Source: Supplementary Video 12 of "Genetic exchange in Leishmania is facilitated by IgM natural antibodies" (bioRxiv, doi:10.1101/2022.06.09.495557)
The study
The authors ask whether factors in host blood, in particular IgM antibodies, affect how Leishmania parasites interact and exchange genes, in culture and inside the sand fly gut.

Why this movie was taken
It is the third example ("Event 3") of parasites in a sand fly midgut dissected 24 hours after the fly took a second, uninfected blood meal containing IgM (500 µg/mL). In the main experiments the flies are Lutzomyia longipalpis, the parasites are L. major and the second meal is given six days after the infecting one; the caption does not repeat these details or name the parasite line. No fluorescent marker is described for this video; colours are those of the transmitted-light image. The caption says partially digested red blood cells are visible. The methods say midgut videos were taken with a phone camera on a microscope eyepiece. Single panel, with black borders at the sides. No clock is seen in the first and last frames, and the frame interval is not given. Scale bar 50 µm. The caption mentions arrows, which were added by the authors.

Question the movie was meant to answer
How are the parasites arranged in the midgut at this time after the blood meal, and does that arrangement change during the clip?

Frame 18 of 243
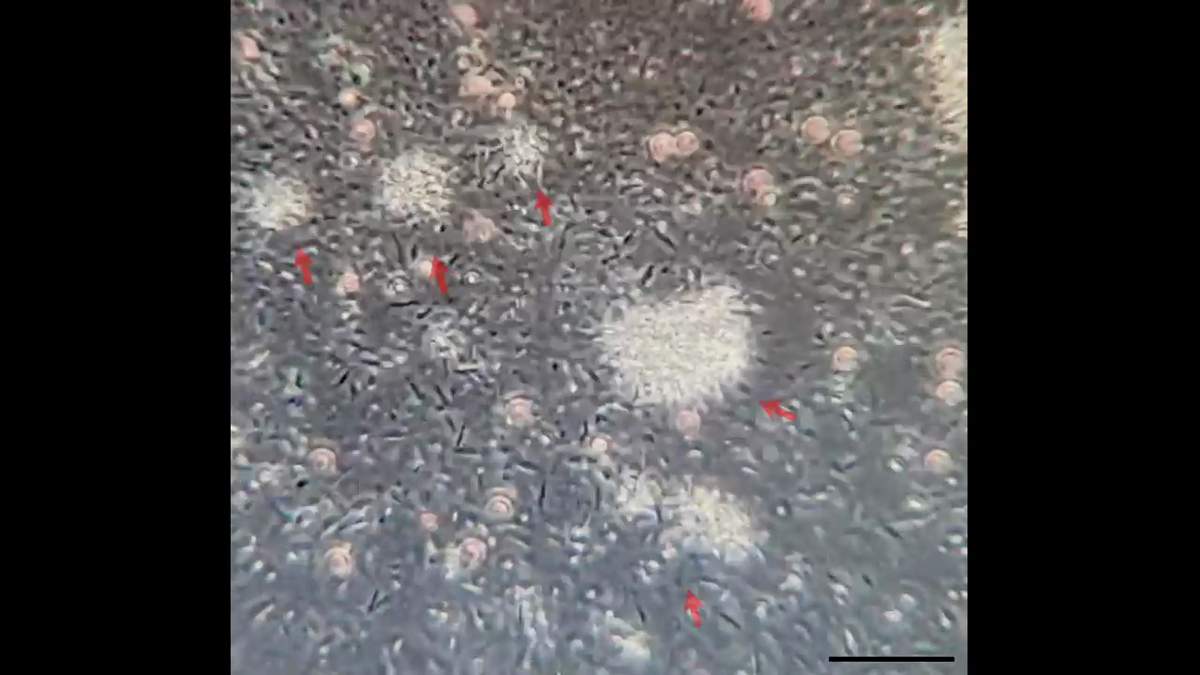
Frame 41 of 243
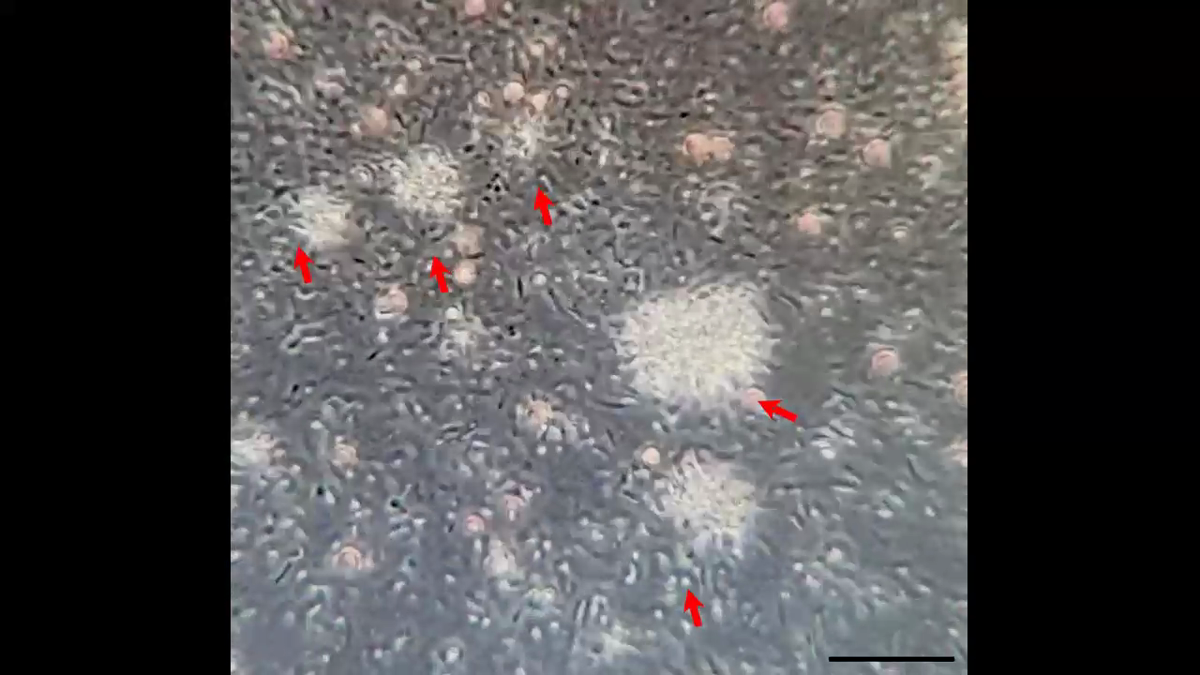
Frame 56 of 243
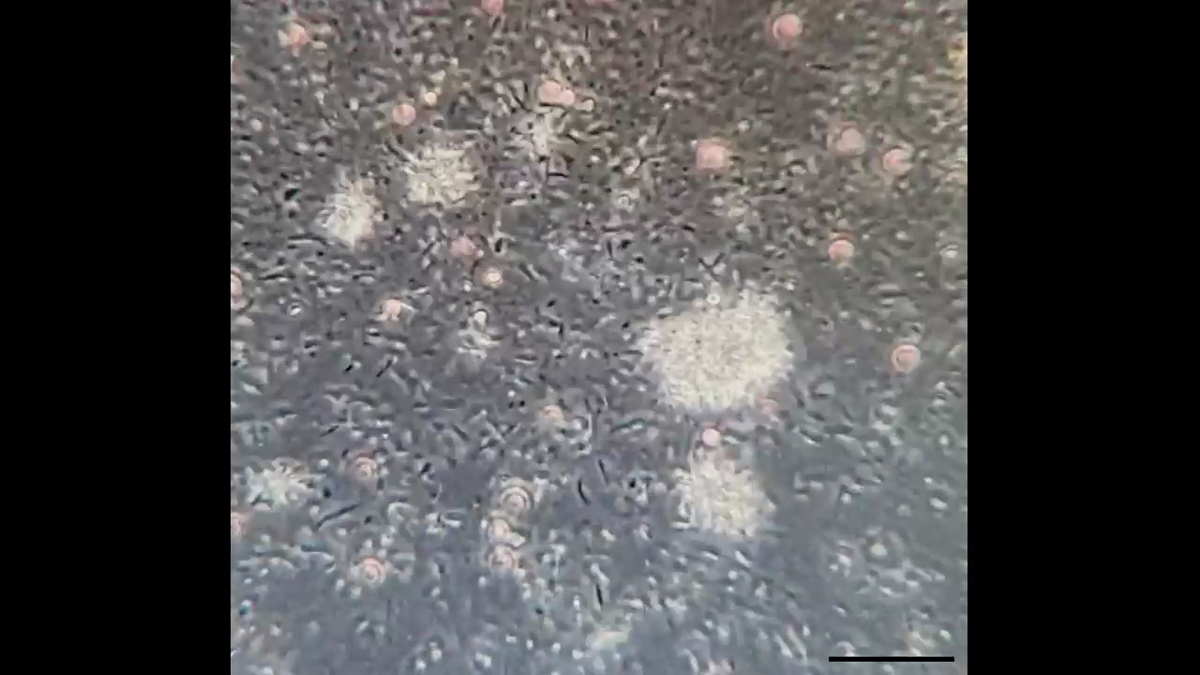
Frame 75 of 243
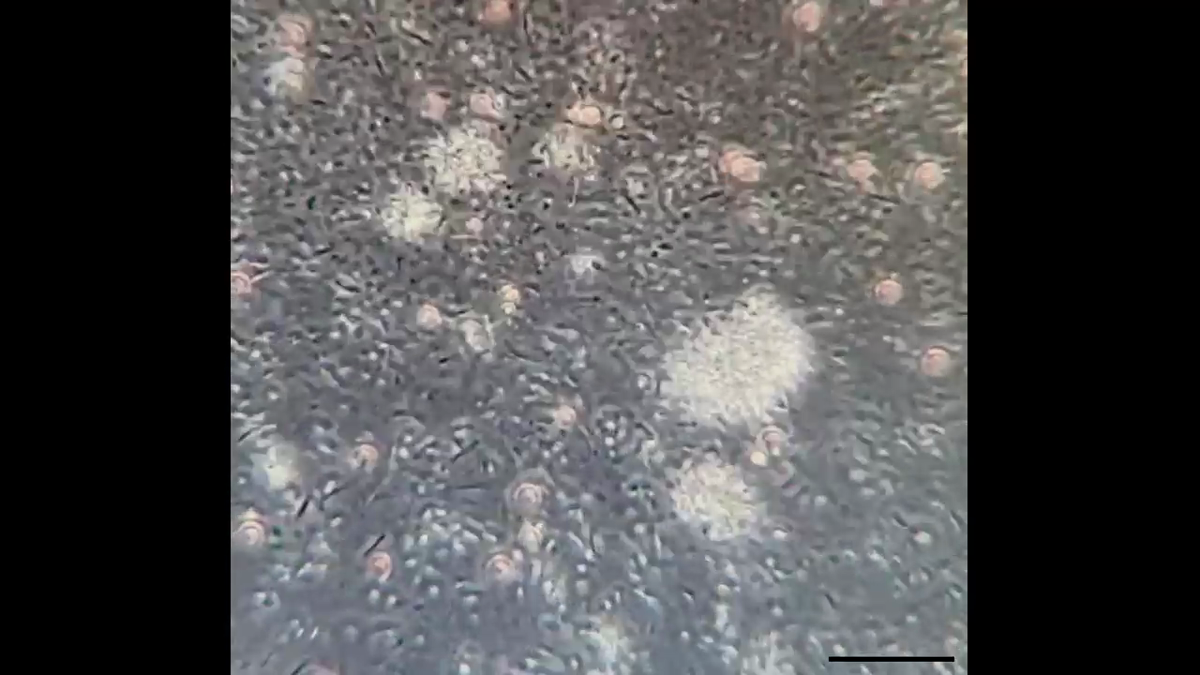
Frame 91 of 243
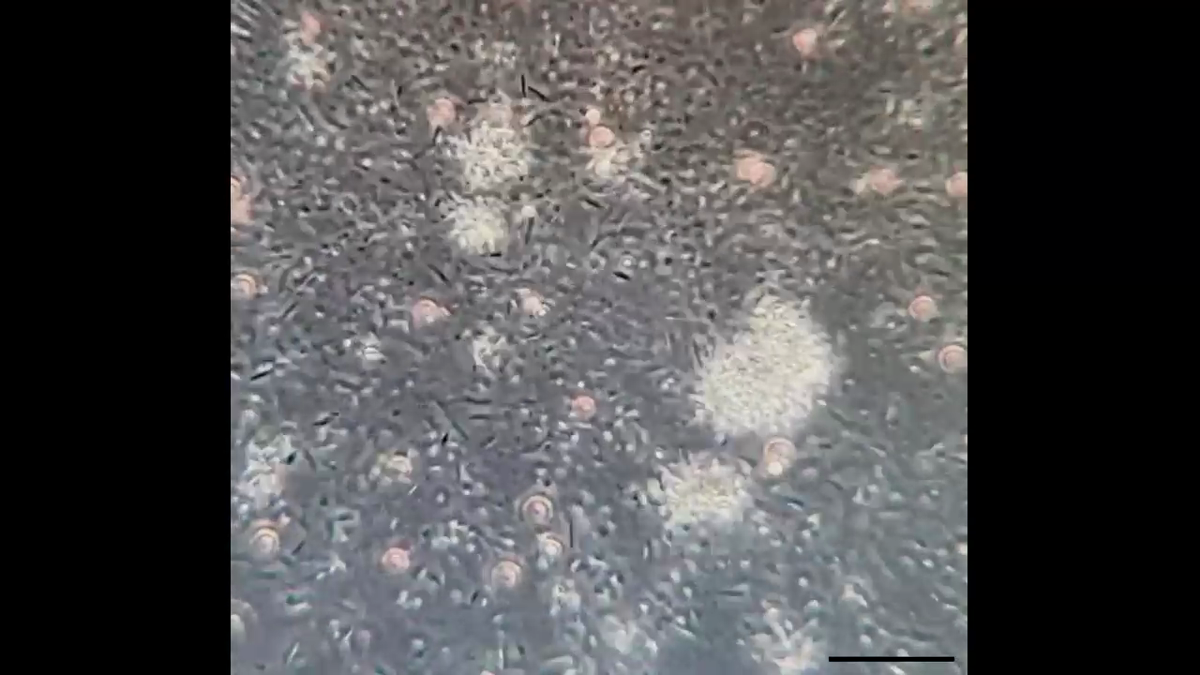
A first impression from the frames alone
Clumps fuse like soft drops, but the largest one stops before rounding up. Seen: the first merged mass shortens from about 55 to 42 µm and the second becomes nearly round (about 35 µm), each with little loss of area. The largest shortens from about 90 to just over 80 µm soon after joining, then keeps that length for about 70 frames while its notch fills. Established: cell aggregates can behave as viscous or viscoelastic drops, rounding more slowly when larger and arresting if their bonds resist rearrangement. Inference: parasites may exchange neighbours inside a clump, which would repeatedly create new cell pairs. That is relevant to genetic exchange, although no exchange is shown. Size alone might explain the delay, or the bonds may give the clump a yield strength.

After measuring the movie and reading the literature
Fused parasite clumps round up unevenly
In one sand fly gut, three pairs of Leishmania clumps joined and shortened quickly; two became roughly round and the largest was still almost twice as long as wide when the clip ended, but the clip cannot tell whether it had stopped or was only slow.

What cannot be tested comes first. There is no clock, no depth and no label, so this movie cannot separate a stopped clump from a slow one, or show that parasites change neighbours.

What is seen: three pairs of clumps join in one sand fly gut. The upper pair goes from a dumbbell of aspect ratio 2.5 to about 1.6 within some six frames, then takes over 100 frames to reach about 1.24. It widens as it shortens, so simple tilting is a poor explanation. The lower pair falls from about 2.05 to 1.33 in roughly 20-25 frames, then fluctuates between 1.2 and 1.5. The largest shortens from 103 to 85 µm in some 25 frames, then holds its length to the end. Its final aspect ratio of 1.8-1.9 is well above the 1.2-1.3 of the big clump before merging.

Did it stop? Its outline becomes slightly more convex and its neck ends wider, which favours slow change. But that trend is significant at two of three thresholds only, and at matched times after contact the aspect ratio hardly falls. I put slowness at about 50% and a yield strength at about 30%.

Size is not a sufficient explanation. The largest rounds about four to five times more slowly than the upper mass, but the upper and lower masses, of similar area, already differ about threefold. Three mergers cannot give a size law.

Other movies: fusion occurs in three of five opened, and large non-round masses in three of five. In Video 3 a much larger pair in culture shortens fast, then slowly, 229 to 213 µm over the last 230 frames, with notches still visible at the end. An apparent pause there came partly from small attached clumps, so it is not evidence that arrest ends by itself. In Video 11 a bent mass keeps its length for 335 frames.

The paper reports clump fusion, in legends and in Supplementary Fig. 6, and shows lobed clumps in Fig. 1, but I found no rounding analysis. Gonococcal microcolonies are the nearest known case: they pull together, fill the gap into an ellipsoid, and only much later become spheres, while a two-colour contact stays mostly flat. Rounding of an outline therefore does not show mixing, and the suggested link to new mating pairs is unsupported. The paper's EdU/BrdU cells were mixed before clumping and do not test it.

I call this a new case of a known kind.

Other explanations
1. Arrest by yield strength of IgM bonds, about 30%. For: flat length, near-flat AR; Video 11's long bent mass stays 137-153 µm through 335 frames. Against: slight ongoing convexity and neck change; Video 3 still shortens slowly.
2. Turning or overlap in depth, about 10% as main cause. For: single view, in-plane turning. Against: upper mass widens as it shortens; big-pair area does not fall at joining.
3. Gut flow stretching the mass, about 5%. Strain at most 0.0005 per unique frame with large residuals, about 4% over the plateau.
4. Threshold or repeated frames: flat length at three thresholds, repeats removed; unlikely for length. It does matter for AR slope.
5. Size alone: n=3, and equal-sized mergers differ threefold; not supported or excluded.

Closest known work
PMC6224386 (opened): gonococcal microcolonies merge in three regimes: pulled together in seconds, gap filled into an ellipsoid in minutes, sphere after half an hour or more; two-colour contact stays mostly flat; motile shell, less motile core. Same: fast then slow shape course, elongated intermediate. Differs: bacteria and pili, known clock, labels. Left as new: the same course seen for IgM-bound Leishmania clumps in a fly gut.
PMC7387529, PMC8097322, PMC5338862 (abstracts only): fusing spheroids, organoids, tumour aggregates. PMC3723561, PMC8794473 (abstracts only): Leishmania mating. Searches for Leishmania clump mechanics returned nothing on rounding.

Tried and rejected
My earlier claim that Video 3 paused and then resumed rounding: rejected. The 231-241 µm pause was partly small clumps joined to the outline; stripped, the fall is gradual. A cubed-radius size law: dropped, since equal-sized mergers differ threefold. The 4.2 [2.8-6.6] and 5.3 [3.3-11.8] rate ratios compare two masses only and are very uncertain at threshold 20 (3.8-75). First segmentation returned nothing; first tracks joined clumps through a red cell, redone. Exponential fits gave a plateau of 1.79-1.84 at two thresholds and failed at the third. Lobe brightness differs by about 5 grey levels, too little to call a seam. Single parasites cannot be followed (correlation 0.57 at one frame). Video 11's AR includes neighbours that join and detach.

